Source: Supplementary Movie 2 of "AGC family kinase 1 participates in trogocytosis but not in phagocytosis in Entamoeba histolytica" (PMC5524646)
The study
The authors look for proteins of this parasitic amoeba that bind the membrane lipid PtdIns(3,4,5)P3, and test two of them, the kinases EhAGCK1 and EhAGCK2, in different kinds of uptake: of fluid, of red blood cells, of dead cells, and of pieces bitten from live cells (trogocytosis). They use gene silencing, uptake assays and live imaging.

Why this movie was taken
It belongs to the live imaging of tagged kinases during uptake of red blood cells (erythrophagocytosis). A living trophozoite expressing GFP-tagged full-length EhAGCK1 (green) was fed labelled human red blood cells (red; the dye is not named). Single panel, confocal microscope, 63x oil objective, 35 °C. The printed clock runs from 0.000 to 1.200 s over 9 frames, about 0.15 s apart if evenly spaced. The scale bar is unlabelled; it is probably 10 µm, as in the matching figure.

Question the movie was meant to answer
Where is GFP-EhAGCK1 in the amoeba while it takes up red blood cells, and does its distribution change at or near the site of uptake?

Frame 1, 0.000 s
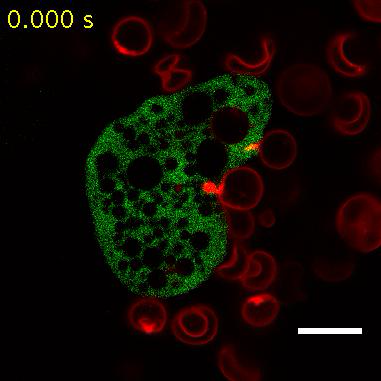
The amoeba is a trophozoite of Entamoeba histolytica, a parasite that feeds by swallowing cells whole (phagocytosis) or biting pieces from live ones (trogocytosis). In other work, its Gal/GalNAc lectin grips the prey and actin drives the membrane around it; PtdIns(3,4,5)P3 appears in the uptake cup (PMC6563779) and can recruit lipid-binding kinases. Here GFP-EhAGCK1 tests whether this kinase gathers where uptake occurs.

Feeding is already under way. Along one flank, the amoeba's surface curves around a red blood cell that remains round outside, while a narrow neck of its labelled material runs into the amoeba and ends in a bright knob. That shape suggests a bite being drawn in, though one optical section cannot show whether the knob is still attached. A neighbouring red cell has a small streak at its contact. The cytoplasm around the streak's inner end holds the densest GFP in the amoeba, about 1.5 times typical vacuole-free cytoplasm, so the kinase may be concentrated there. The equally bright knob carries little GFP, which argues against prey label leaking into the GFP signal; thicker cytoplasm could still contribute. Elsewhere GFP-EhAGCK1 is spread through the cytosol, excluded from the many vacuoles and without a continuous rim at the plasma membrane. One large vacuole has a faintly labelled edge and probably holds earlier prey. No GFP collar surrounds the knob.

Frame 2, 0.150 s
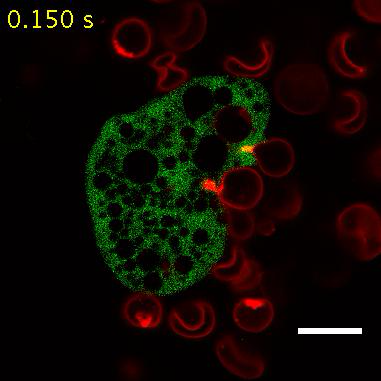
The amoeba appears to be pulling on two red cells at once. The neighbouring red cell now tapers to a point where it meets the streak, and the streak runs inward from that point as a short wedge. This strengthens the view that it is prey membrane being drawn into a narrow uptake site, probably by actin-driven forces, although actin is not labelled. GFP around the streak rises to about 1.7 times typical vacuole-free cytoplasm, clearly above any other patch in the amoeba, so EhAGCK1 is probably enriched here. In other work, this kinase sits at the tunnel joining a half-eaten cell to the forming bite (PMC8616307), which a pinched contact would resemble; without free GFP as a control, crowded cytoplasm remains possible.

At the first site, the neck and knob barely move while the cytoplasm and vacuoles around them shift, and the neck dims slightly, suggesting that the bite is held in place and not yet cut free. GFP at the knob stays below that of the open cytoplasm, so this narrow neck shows no enrichment. Some vacuoles shift by almost a micrometre if the bar is 10 µm; that is very fast for 0.15 s, so rates from this clock need caution.

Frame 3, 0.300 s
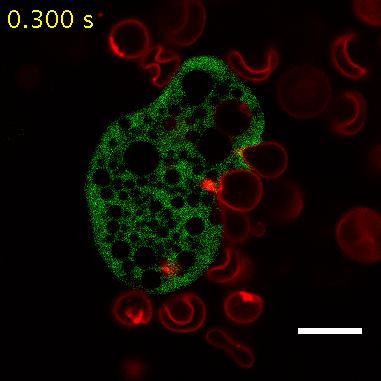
The amoeba pushes out a broad lobe between two loose red cells while keeping its hold on its prey. The lobe's front is nearly free of vacuoles, so its even GFP, with no brighter rim, probably reflects clear cytoplasm rather than kinase recruitment; in other work, trophozoites moving on glass form blebs and pseudopods filled by pressure gradients (PMC11302856). It advances about 3 µm if the bar is 10 µm, implausibly fast for 0.15 s, so the clock probably understates the real interval.

At the second site, the red cell is drawn deeper and stretched into a teardrop, with amoeba cytoplasm along both sides of its tip. The bright streak shrinks to about a third of its area as the prey's body moves inward; some may have left the focal plane. GFP at the tip also falls back, to about 1.3 times typical clear cytoplasm, no more than patches elsewhere, so the earlier enrichment fades along with the streak.

The first knob holds its place, but prey label in its neck drops sharply while a weak link remains; the neck is thinning or slipping out of the plane. Near the opposite end, a prey-label patch brightens, probably earlier-ingested material entering focus.

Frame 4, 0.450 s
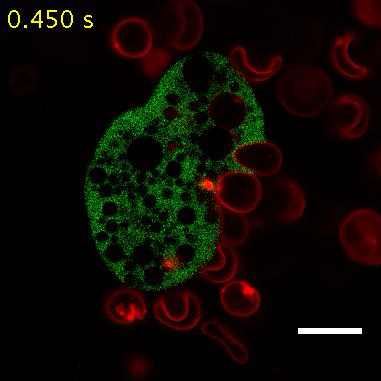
The amoeba draws the second red cell further in. Its pointed tip has relaxed into a blunter, egg-shaped end, and amoeba cytoplasm now flanks roughly half its length. The streak at the tip is gone from this plane, so the cell may be going from being pinched to being engulfed whole. A short prey-label strand now lies 2 to 3 µm further in, beside the large vacuole that holds earlier prey; it could be the streak cut off as a bite, or older cargo coming into focus. GFP-EhAGCK1 along the contact is at most about 1.2 times the cytoplasm just behind it, with no thick collar, so any enrichment at the earlier streak was local or brief.

At the first site, the knob stays put and shrinks slightly, its faint link to the red cell about as dim as before. This could be the bite separating, but a neck leaving the plane would look the same. GFP at the knob remains below that of the open cytoplasm.

An unlabelled vacuole moves into the lobe's formerly clear front, as expected if cytoplasm streams in behind a pressure-driven bulge. The kinase there still looks cytosolic, without a membrane rim.

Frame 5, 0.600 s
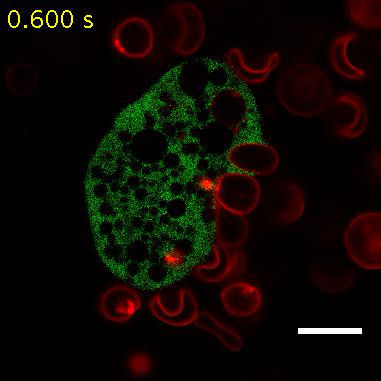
The amoeba draws the second red cell inward by somewhat less than 1 µm, if the bar is 10 µm. The prey keeps its rounded inner end and narrows into an oval, about 7 by 4.5 µm, with cytoplasm flanking about half of it. No pinched tip returns, which favours whole-cell engulfment at this stage. GFP-EhAGCK1 still forms no thick collar around it, so strong kinase accumulation does not visibly accompany this stage.

At the first site, little changes: the knob hardly moves, and the weak label between it and the red cell's rim neither strengthens nor disappears. A thin link may persist in or just outside this plane. The knob carries no more GFP than its vacuole-rich surroundings.

The small prey-label strand beside the large vacuole persists and brightens a little, so it is a real internal body, although its origin stays open.

The lobe's tip draws back by about 1 µm and the notch behind it fills with vacuole-poor cytoplasm, probably as flow is redirected sideways. Several vacuoles move toward the lobe. Near the opposite end, the prey-label patch brightens beside a vacuole, consistent with older cargo entering focus.

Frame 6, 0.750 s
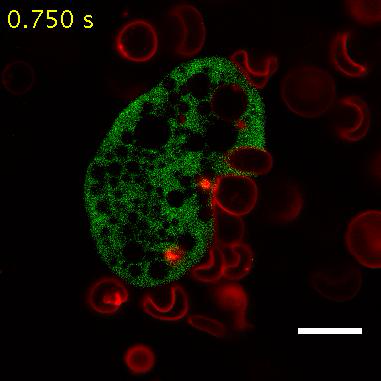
The amoeba's cytoplasm keeps closing over the second red cell. The prey's outer end moves in by about 1 µm, if the bar is 10 µm, while its inner end barely advances, so it becomes a shorter oval with the upper lip reaching most of the way along it. That continues to favour whole-cell engulfment, probably by actin-driven extension of the cup, but the mouth is still open. GFP-EhAGCK1 fills the lips and gives a thin speckled overlap along the contact, without a clear collar.

Beside the large vacuole, the small prey-label body brightens into a distinct spot. Material from the lost streak, rounding up as it enters focus, would look like this; so would older cargo, and GFP does not gather on it.

At the first site, the knob is a compact spot that has hardly changed, with the same weak link to the red cell, whose facing edge lies flatter against the amoeba. Severing remains unresolved, and little GFP lies there.

The lobe again fills with vacuole-poor cytoplasm at its tip and outer flank, bulging against a loose red cell that folds beside it, consistent with renewed forward flow. Its GFP looks cytosolic.

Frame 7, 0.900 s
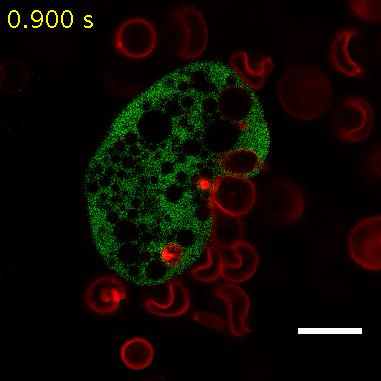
The amoeba appears to finish swallowing the second red cell whole. The upper lip now wraps around the prey's outer end down to the lower side, so cytoplasm encircles it in this plane. The prey shifts inward, its outer end by about 2 µm and its inner end by about 1 µm if the bar is 10 µm, and shortens again. Actin-driven closure of the cup probably does this, but one section cannot show that the membranes have fused. A faint scrap of prey label just outside the closure could be trapped or pinched-off prey membrane, or part of another cell. GFP-EhAGCK1 borders the prey with the same thin speckling and no bright cap at the closing lips, so closure brings no visible kinase burst.

At the first site, the knob stays compact and in place, with no visible neck.

The prey-label patch near the opposite end resolves into a round compartment about 3 µm wide with a bright knot inside, supporting earlier-ingested material in a phagosome.

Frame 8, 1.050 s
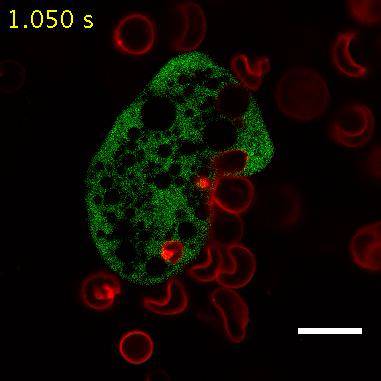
The amoeba carries the second red cell deeper and seals it behind a thick wedge of cytoplasm. The prey's outer end moves in by about 1.5 µm and its inner end by about 1 µm, if the bar is 10 µm, leaving roughly 4 µm of GFP-filled cytoplasm beyond it. This strengthens the case for whole-cell engulfment, although the layer separating it from the first red cell is very thin and membrane fusion cannot be seen. A bright prey-label point at its outer end could be membrane gathered where the cup closed. GFP-EhAGCK1 shows no cap there, only the same thin speckled overlap along the prey.

At the first site, the compact knob stays put, and the label between it and the red cell fades further, leaving no visible neck. GFP there stays below that of the open cytoplasm.

The end that made the earlier lobe pushes out a new vacuole-poor bulge by about 1.5 µm, with a large vacuole moving toward it, consistent with pressure-driven flow. Its GFP is about 1.2 times that of clear cytoplasm elsewhere but even, without a membrane rim, so it again looks cytosolic. The phagosome near the opposite end shows a clearer labelled rim around its bright knot.

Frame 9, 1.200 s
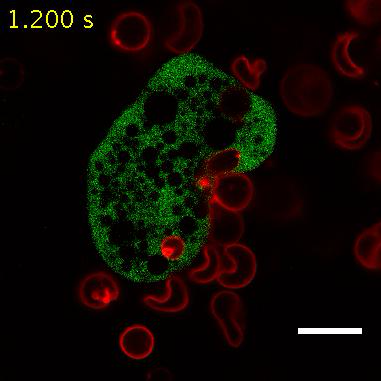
The amoeba carries the swallowed red cell further in, with both ends moving by about 1 µm if the bar is 10 µm, and the prey tilts so its inner end approaches the knob. The bright prey-label point stays on its outer end and travels with it, so it is probably gathered prey membrane inside the new compartment rather than a scrap left at the surface. The lobe behind rounds out and a small vacuole enters it, as expected if cytoplasm flows in, though fusion of the closing lips still cannot be seen.

GFP-EhAGCK1 keeps only thin speckling along this prey and does not gather at the knob. Over the whole movie, the kinase stays mainly cytosolic; the early streak is the one contact where GFP rose above every other patch in the amoeba, with no lasting collar as this cell is enclosed.

The first red cell stays outside, rounder now, with prey label brightening at its contact below the knob. This may be renewed pulling, but the knob hardly moves and severing remains unresolved. Across the movie, knob and red cell have shifted inward together by just over 1 µm, as expected if both are held by the same patch of surface.

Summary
The trophozoite feeds on red cells by gripping them and drawing its surface around them. In other work, actin powers this and PtdIns(3,4,5)P3 marks the uptake cup (PMC6563779); neither is labelled here. At 0.000 s, a labelled neck and knob extend from one red cell into the amoeba, like a bite in progress. The neck dims sharply by 0.300 s, leaves a weak link to 0.750 s and is gone from this plane by 1.050 s, while the donor stays outside; severing is unproven. A second red cell is first pinched at a bright streak (0.000–0.150 s), becomes a teardrop (0.300 s), then rounds at its inner end and slides in (0.450–0.750 s). As the streak vanishes, a small prey-label body appears further in and brightens by 0.750 s; it may be a severed bite or older cargo. Cytoplasm encircles the cell in this plane from 0.900 s and carries it deeper by 1.200 s, though fusion of the lips is not resolved. Meanwhile vacuole-poor lobes bulge and cytoplasm flows, probably driven by pressure. GFP-EhAGCK1 stays mainly cytosolic. These movements are too fast for the printed clock, which probably understates the real time.

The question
The movie answers this largely, for one cell. GFP-EhAGCK1 fills the cytosol, is excluded from vacuoles and forms no continuous plasma-membrane rim in any frame. As the second red cell is enclosed (0.450–1.200 s), GFP at the contact is at most about 1.2 times the cytoplasm behind it, with no collar or closing cap; this fits the authors' own description of no preferential localisation. In their companion movie, EhAGCK2 forms an obvious rim around a red cell. The exception is the pinched contact: at 0.000–0.150 s it holds the densest GFP in the amoeba, about 1.5 and then 1.7 times typical clear cytoplasm, and by 0.300 s it is no brighter than patches elsewhere. Prey label leaking into the GFP signal does not explain this, because the equally bright knob has little GFP. A brief, weak gathering at a narrow pinch would suit a kinase reported at trogocytic tunnels (PMC8616307), and the authors' live-cell movie shows much stronger GFP-EhAGCK1 there. But the first cell's neck shows no enrichment, and one cell, one plane and no free-GFP control prevent a firm conclusion.

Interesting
1. The amoeba may switch one red cell from being pinched (0.000–0.300 s) to being swallowed whole (0.450–1.200 s), losing the kinase from the contact as it does, so uptake mode might be decided after contact. Confidence is moderate, because the pinch could have left focus. Fast volumetric imaging with actin and PtdIns(3,4,5)P3 reporters would test it.

2. The swallowed red cell's outline goes from a circle about 5.6 µm wide to an oval about 5.3 by 3.6 µm (if the bar is 10 µm), losing over a third of its area in this plane. The cup may squeeze its prey or force volume loss. The shape change is clear, but volume loss is uncertain because the cell tilts, and the outside donor's outline also shrinks by about a fifth. Three-dimensional volume measurements, with actin or myosin II inhibited, would separate these.

3. The knob drifts only about 1.2 µm in the whole movie and keeps its distance from its donor to within about 0.3 µm while nearby vacuoles stream past, suggesting that it is tethered to the cortex or still joined to its donor. Confidence is high that it is held, low on how. Imaging actin and the neck in 3D, then cutting the neck with a laser, would distinguish them.

